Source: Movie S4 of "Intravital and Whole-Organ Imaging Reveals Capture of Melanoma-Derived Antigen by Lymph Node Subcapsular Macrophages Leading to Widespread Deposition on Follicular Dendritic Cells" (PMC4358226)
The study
The authors inject B16.F10 melanoma cells making a cytoplasmic tdTomato fusion protein into the footpad of mice. The protein serves as a fluorescent stand-in for tumour-derived antigen, which they follow in draining lymph nodes.

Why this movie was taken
To view transferred B cells and tdTomato signal together in the tumour-draining popliteal lymph node of a live, anaesthetised mouse, by two-photon microscopy. Red: tdTom+ structures. Green: macrophages (probably GFP in CX3CR1+/gfp recipients, as in the related figure; the caption does not say). Blue: naïve B cells, labelled with CellTracker Blue (CMAC) and injected intravenously 24 h before imaging. Single panel, 3D volume rendering on white; the virtual view zooms into a tdTom+-rich region, so changes in apparent size and position are partly due to the view. Stacks every 20 s for about 20 min; printed clock 0:00:00 to 0:19:41. Scale bar 30 µm in the first frame, 10 µm in the last.

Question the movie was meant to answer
How do naïve B cells behave around tdTom+ structures in the draining lymph node, and do they contact them?

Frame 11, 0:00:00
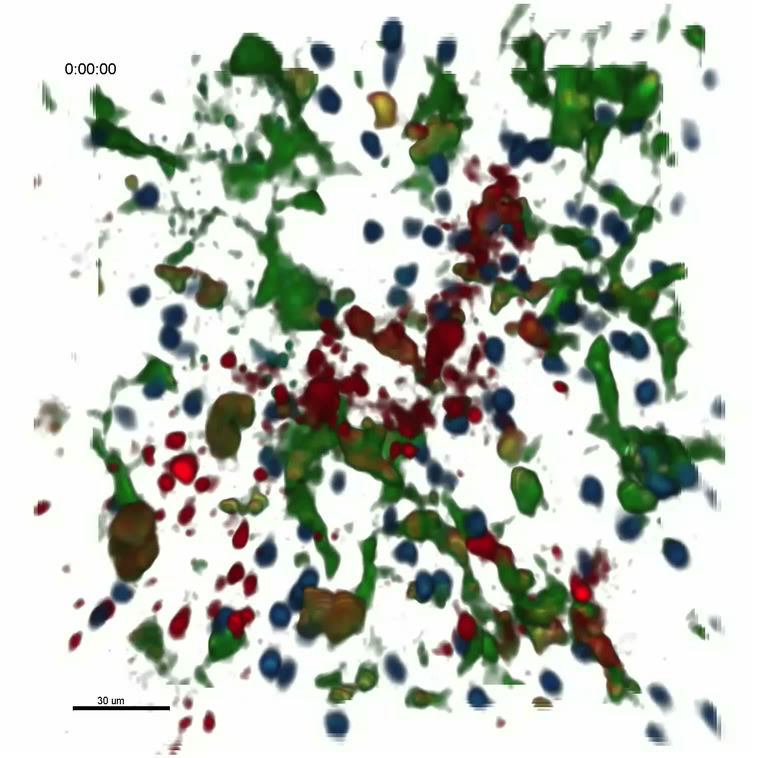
The popliteal lymph node filters lymph from the footpad, so material shed by the melanoma arrives through afferent lymphatics and meets resident macrophages that capture it. Naïve B cells enter from the blood, crawl along stromal networks and survey surfaces; in other settings, sinus-lining macrophages display intact antigen that B cells can pick up. Here tdTomato stands in for tumour antigen, and the experiment asks whether transferred B cells merely pass tdTom+ structures or touch and stay with them.

At the start, macrophages (probably CX3CR1-GFP+) form a branched meshwork of bulky bodies and long processes. The tdTomato is unevenly distributed: irregular, granular masses tens of micrometres across lie against macrophages, while discrete rounded bodies of only about 5 µm are scattered nearby. Those small bodies are too small to be typical intact melanoma cells, so they are probably fragments, vesicle clusters or cargo inside unlabelled cells. Several macrophages carry both signals, consistent with uptake, though autofluorescence or overlap in depth could contribute. CMAC-labelled B cells, compact and mostly rounded, are dispersed throughout, so they have already homed into the tissue. Some abut tdTom+ masses or macrophages, but one projected view cannot establish true contact, and motility remains to be seen.

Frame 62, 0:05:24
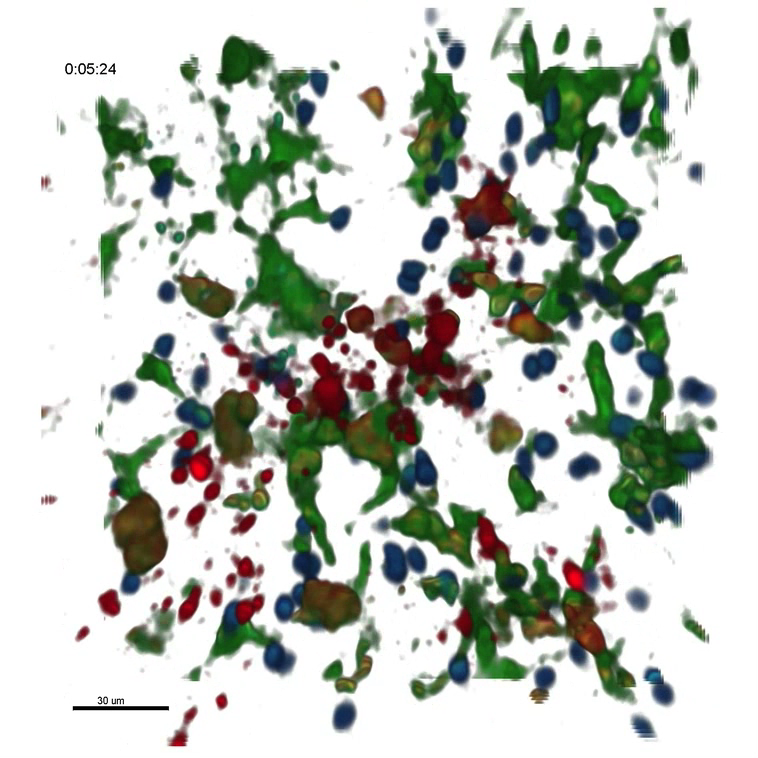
The naïve B cells are patrolling a largely fixed landscape: over five minutes most change neighbours, and several stretch from round to oval as they go, while the macrophage bodies and their main processes hold their places. That fits amoeboid crawling along unlabelled stroma, with macrophages as anchored surfaces.

Encounters with antigen vary. One B cell beside the central tdTom+ mass moves off along the neighbouring macrophage, whereas another appears to settle against the granules at the mass's edge and remains there for the last few minutes. Such pauses could be surveying contacts through antigen-independent adhesion or simply crowding. Most naïve B cells would not be specific for this antigen, and the projection still leaves true contact unproven.

The tdTom+ material stays localised but changes form: the upper granular mass becomes more compact, and the central one resolves into rounder bodies. Carrier cells may be contracting or rearranging cargo, although a depth shift could contribute. The scattered small bodies largely keep their arrangement, suggesting they are held rather than flowing freely.

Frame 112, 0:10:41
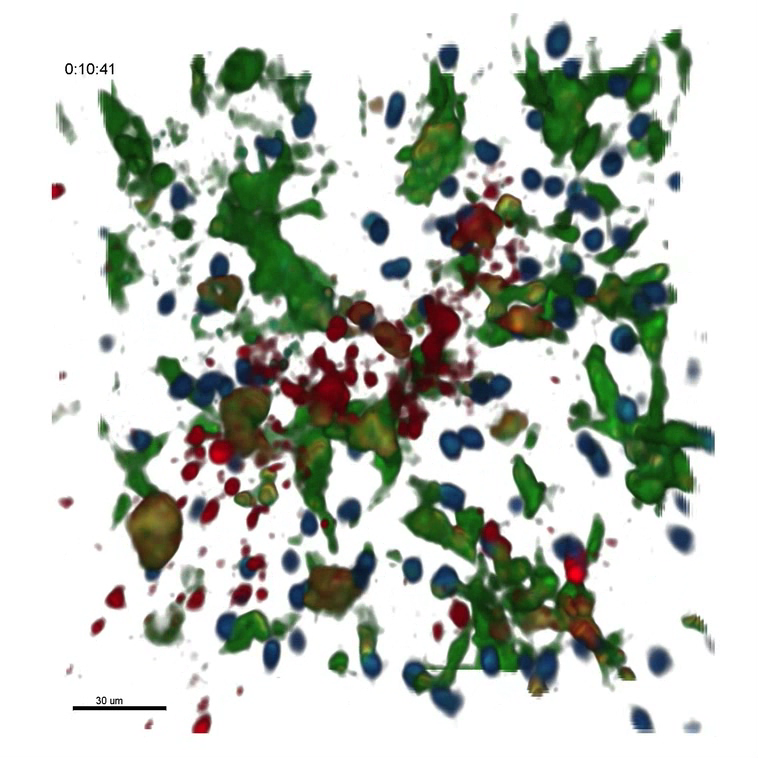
The naïve B cells keep patrolling, but traffic now bunches locally. Beside the large macrophage-like cell carrying both signals, left of the central tdTom+ mass, a few B cells gather by about 8 min, and by 10:41 a row of four or five runs along its upper end, from a neighbouring macrophage process to the nearby tdTom+ granules. Elsewhere B cells still exchange neighbours, so this is not a general arrest. Shared stromal tracks, adhesion or a local chemokine cue could slow cells here; antigen recognition is less likely in an unselected naïve population, and individual identities cannot be followed securely through the cluster.

The tdTom+ deposits persist while B cells pass, with no clear transfer of signal into them. One dual-signal cell further up opens a central gap that lasts for minutes, perhaps an unlabelled vacuole or a folded cell body.

Macrophage positions remain stable. The upper-left bodies merge into a thick band, but other macrophages nearby fill out too, so tissue drift in depth probably explains part of this rather than rapid growth.

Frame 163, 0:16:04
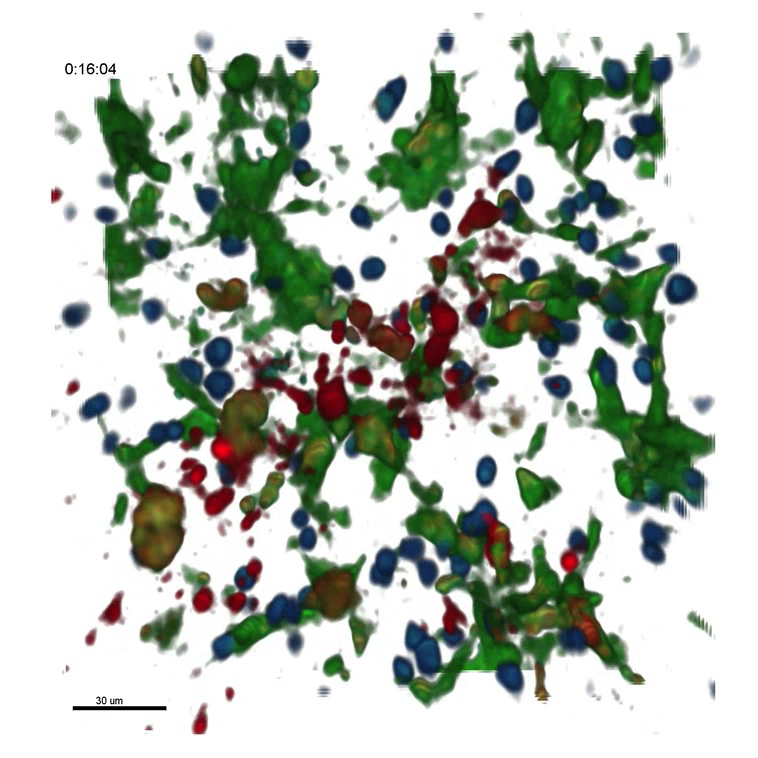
The naïve B cells show both sides of their surveying behaviour: most keep moving, while some linger. The row beside the large dual-signal cell has broken up, with rounded B cells now above it and others strung along a neighbouring macrophage process. Some B cells stay close to its upper end throughout, so the row was transient but the occupancy of this site was not. In the lower macrophage network, a B cell reaches a tdTom+ body at about 11:38, and one remains against it through 16:04. Adhesion or local confinement could hold these cells; nothing here demonstrates antigen recognition.

Another B cell leaves the right edge of the central tdTom+ mass after about 13 min and now overlies a tdTom+ speck. The speck lay ahead of the cell before it arrived, so the B cell probably reached or passed over it rather than carrying it away.

The central deposit looks more broken up, and the nearby dual-signal cell fades, through carrier movement, fragmentation or depth drift. The upper cell's gap gives way to a two-lobed outline, making a folded body likelier than a vacuole.

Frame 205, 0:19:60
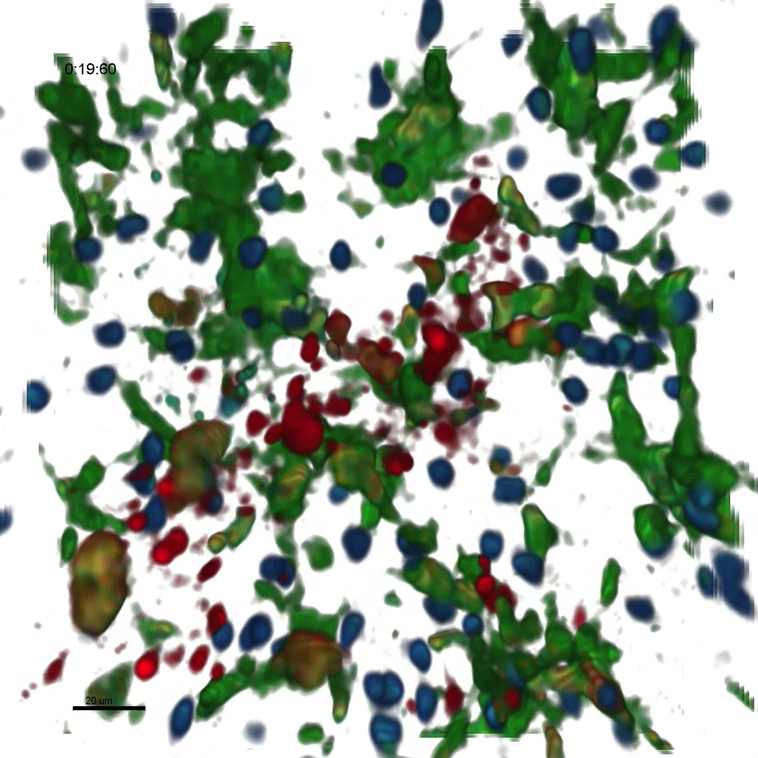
The naïve B cells end the movie still surveying: they come against tdTom+ bodies, linger for minutes, and often move on. In the lower macrophage network, the B-cell signal held against the tdTom+ body stays until about 18:18, then shifts, and two B cells become distinct, one above the body and one separated to its side. The earlier single lingering cell may therefore have been two overlapping cells. The body itself turns from a strip into beads, perhaps through carrier rearrangement or fragmentation.

Beside the large dual-signal cell, B cells shift from its upper end to its left flank, where several are stacked among tdTom+ bodies from about 18:00 to the end. This site has kept B cells nearby for some twelve minutes, though their identities may have changed.

Elsewhere, one B cell reaches a small dual-signal body by 18:18 and remains nearby, and another overlies a tdTom+ speck from about 18:00. The B cell that overlay a speck at 16:04 moves on to a right-hand macrophage by about 17:00, which supports passage rather than capture. Others line up along those macrophages, away from the main deposits, so local gathering does not require abundant tdTomato. Repeated apparent contact is supported; antigen uptake or specific recognition is not.

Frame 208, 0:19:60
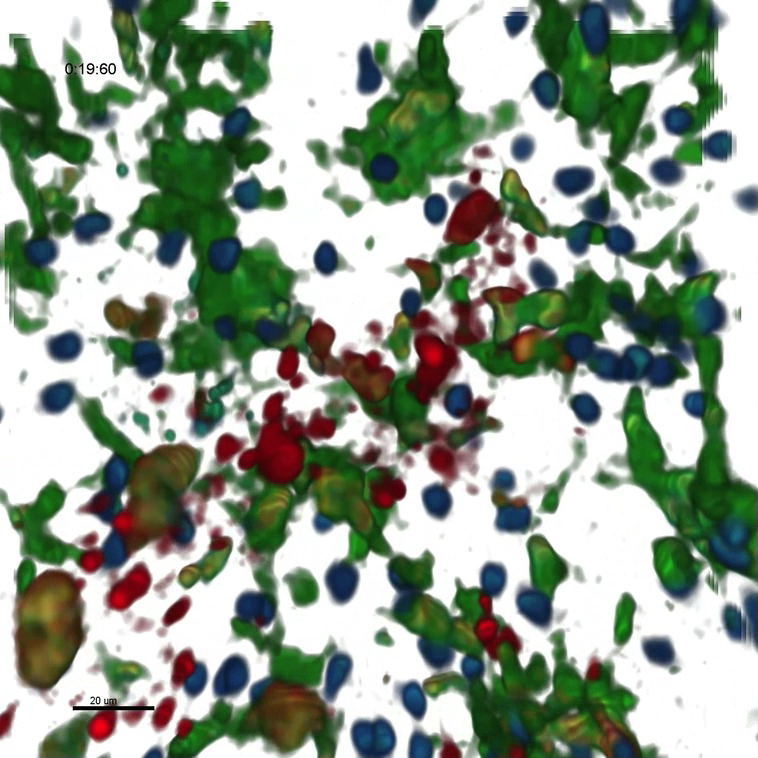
The tissue is held at one instant here: the clock does not advance and the view only zooms in, so the spreading apart of B cells and macrophages is not migration. Every B cell keeps the same neighbours, and no tdTom+ body changes shape.

The closer view does show the final arrangement around the large dual-signal cell. B cells roughly 6–7 µm across, typical of small resting lymphocytes, border it on both sides, some apparently touching tdTom+ bodies. These could be cells that have stayed since the earlier row or others that replaced them.

Further down, a tdTom+ speck overlaps one B cell and a larger body abuts another. These could be surface contacts, captured material, or just alignment in depth. The views so far cannot separate those possibilities, so uptake remains unproven.

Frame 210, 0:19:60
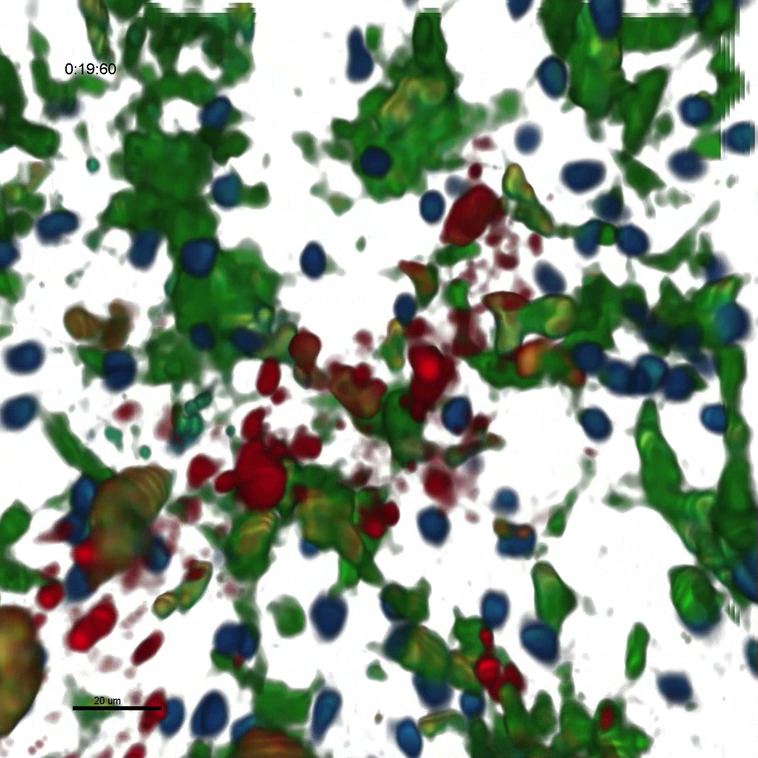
The cells are still held at the same instant: the clock does not advance, and the B cells, macrophages and tdTom+ bodies spread apart only because the view magnifies. Nothing here adds to the evidence on motility, contact duration or antigen transfer.

The closer view does show that the central tdTom+ deposit includes a smooth, lobed body roughly 10–12 µm across, pressed against a GFP-bright macrophage. That is large enough to be a whole cell, so not all of the tdTomato here need be small fragments. It could be a phagocyte filled with cargo, a dying tumour cell or merged debris; its shape alone cannot tell these apart. The nearest B cells mostly sit beside other tdTom+ bodies rather than ringing this one, so at this moment B-cell proximity does not simply follow the size of the deposit.

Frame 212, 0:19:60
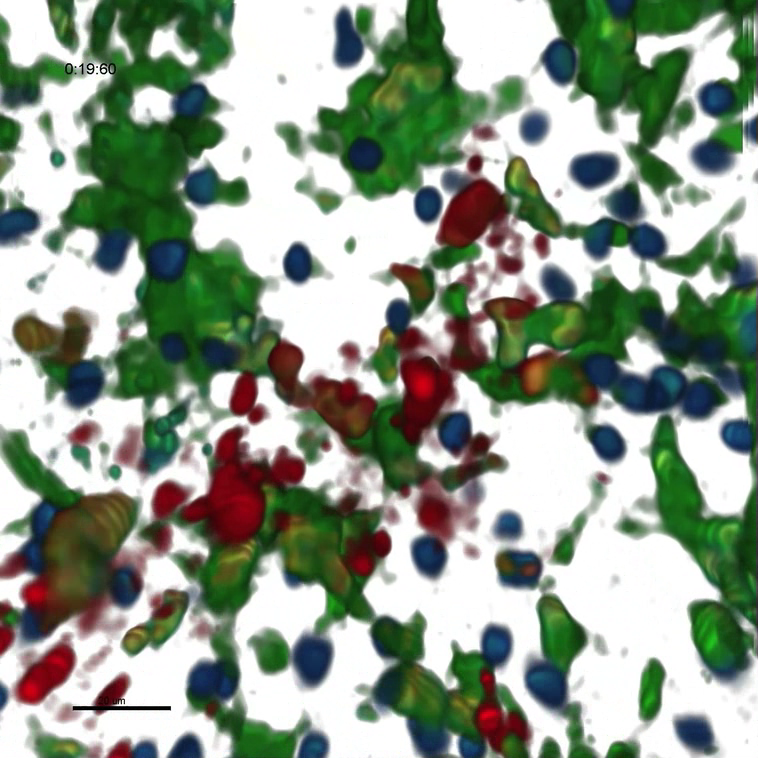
The cells remain at the same instant: B cells and macrophages keep the same neighbours and overlaps while the view magnifies, so this interval adds no evidence about migration, contact duration or antigen transfer.

The closer view does draw attention to a cluster of small beads, about 2–4 µm each, between the upper-left macrophages and the central tdTom+ deposit. The beads appear to combine GFP and CMAC-channel signal and are smaller than the intact B cells nearby. They could be macrophage fragments or processes carrying debris from labelled lymphocytes, since lymph node macrophages are known to clear dying cells, but autofluorescence or channel bleed-through would look similar. Nothing here shows a B cell dying or being engulfed.

This also cautions against reading every mixed signal as tumour-antigen uptake. The small dual-signal body overlying a B cell to the right of the deposits stays aligned with it, but could still lie in front of that cell rather than on or inside it.

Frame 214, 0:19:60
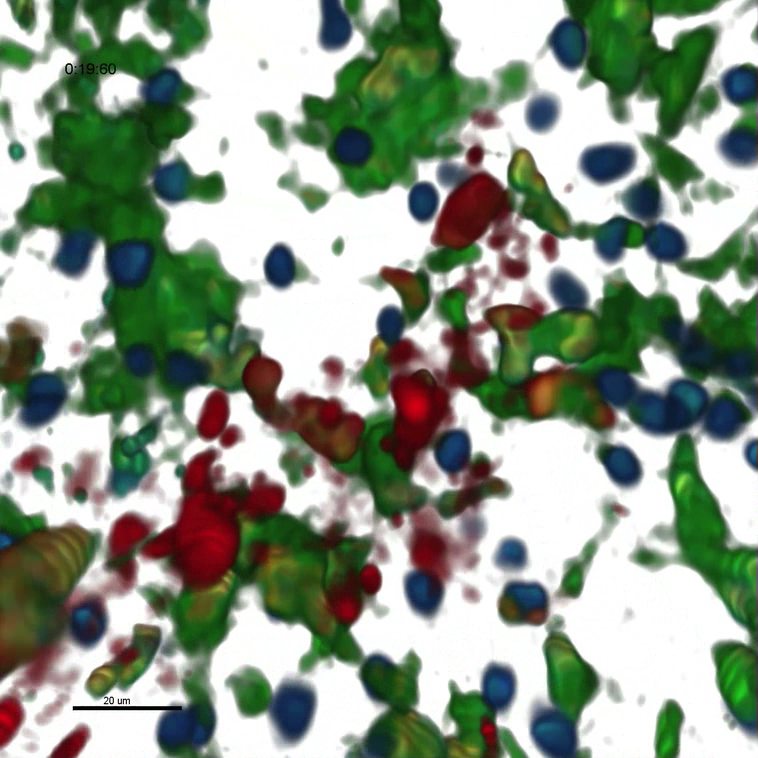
The cells are still held at the same instant, so the B cells and macrophages add nothing on migration, contact duration or antigen transfer. However, the closer viewpoint gives a little depth information. To the right of the deposits, the small dual-signal body shifts from across the B cell's middle to its lower margin. With time stopped, this is parallax, not movement. The body therefore probably lies at a different depth, perhaps in front of the B cell or on its near surface, which weakens the case that this B cell has internalised it.

A B cell beside the large dual-signal macrophage-like cell also has a tdTom+ patch within its outline. That pairing stays roughly aligned, so it is the better candidate for close contact or captured material. Even so, overlap with haze from the surrounding tdTom+ deposits could produce the same appearance, and uptake remains unproven.

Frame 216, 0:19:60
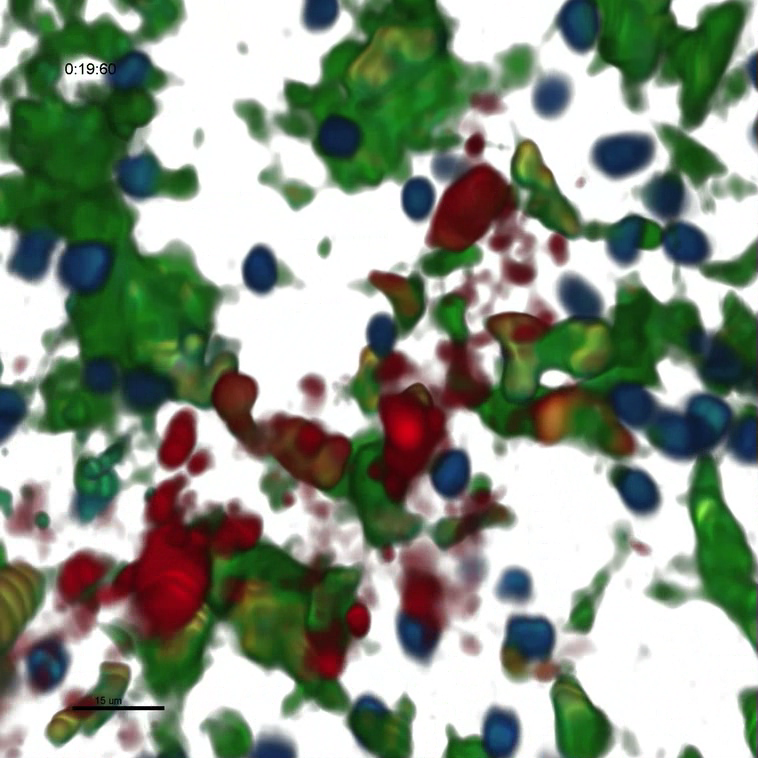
The cells are still frozen at the final time point, so the B cells show no new migration, pausing or antigen transfer. The closer viewpoint does test two apparent contacts. To the right of the deposits, the small dual-signal body slides almost entirely below the B cell it once crossed, and a tdTom+ speck separates from that cell's edge. This strengthens the earlier inference that the material lies nearer the viewer rather than inside the B cell.

The larger tdTom+ body that seemed to abut a neighbouring B cell now covers more of that cell's upper edge. This too is parallax, so the pair probably differs in depth and their abutment is weaker evidence of touching than I first suggested.

By contrast, the B cell near the large dual-signal macrophage-like cell keeps its tdTom+ patch within its outline. It remains the best candidate for close contact or captured material, though signal in front or behind could still explain it.

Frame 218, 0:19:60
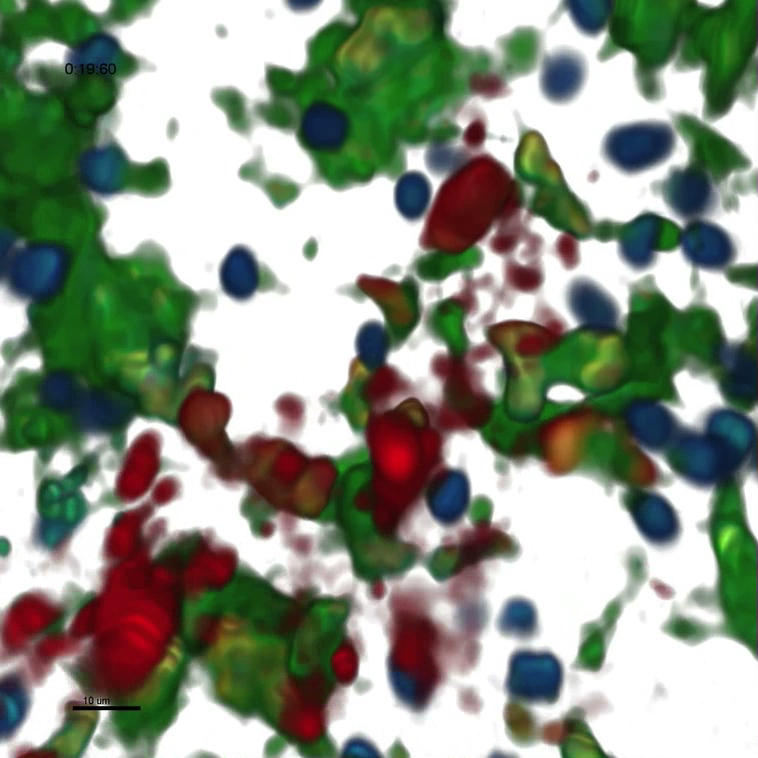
The cells are still held at the final time point, so the B cells show no further migration or antigen transfer, but the shifting viewpoint settles one pairing. To the right of the deposits, the small dual-signal body now stands clear of the B cell it once crossed, with a visible gap between them. That B cell has therefore not internalised it, and the encounter I described at 18:18, if it is the same pair, may have been alignment in depth.

The larger tdTom+ body nearby slides further across its neighbouring B cell, so that overlap also depends on viewpoint. The B cell with the tdTom+ patch is now mostly cut off, leaving the best candidate for captured material untested.

The large tdTom+ body against the lower-left macrophage carries regular bands, probably steps between optical sections rather than membrane folds. Its length, nearly 20 µm here, may be exaggerated, so it cannot by itself identify an intact tumour cell.

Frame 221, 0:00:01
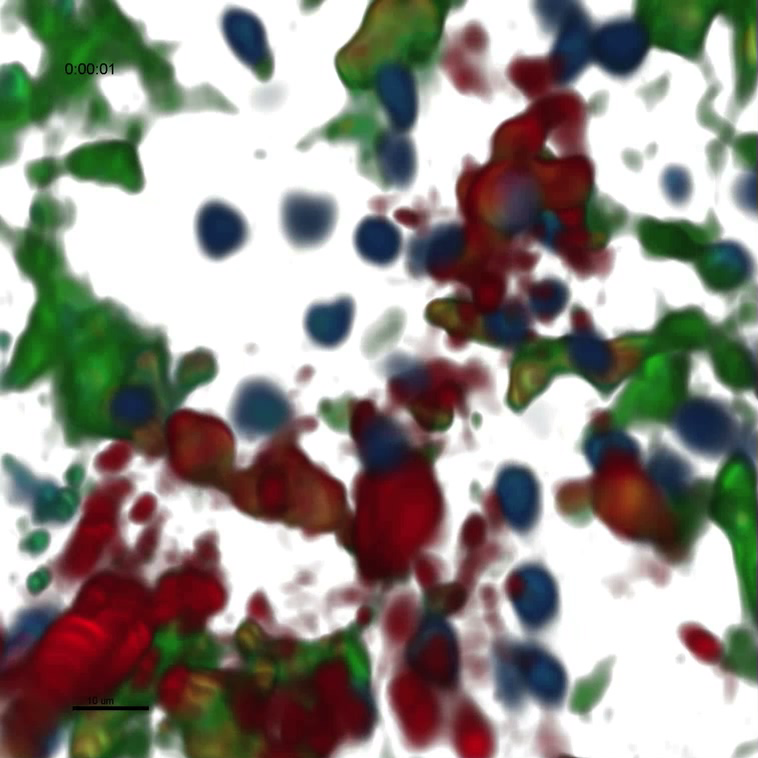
The recording has returned to its first moments in this closer view, so the B cells have not jumped; the differences from the previous frame are twenty minutes of tissue change seen in reverse. B cells occupy largely different positions at the two times, whereas the chain of dual-signal bodies and the large lower-left tdTom+ mass remain recognisable, supporting mobile lymphocytes surveying anchored antigen carriers.

The upper tdTom+ deposit starts as a branched, lobed cluster nearly 30 µm long, with B-cell signal overlapping it, and ends as a smooth body about 15 µm long with small fragments below. Carrier contraction or dispersal could do this, but nearby macrophages also look much fuller at the end, so drift in depth remains likely.

B cells already overlap tdTom+ material at the start. One crosses the top of the upright tdTom+ column at the right end of the chain, which is the central mass of this close view, and another, lower right of that column, has a tdTom+ patch at its margin. Such close associations therefore do not require prolonged searching during the movie, though contact and uptake remain unproven.

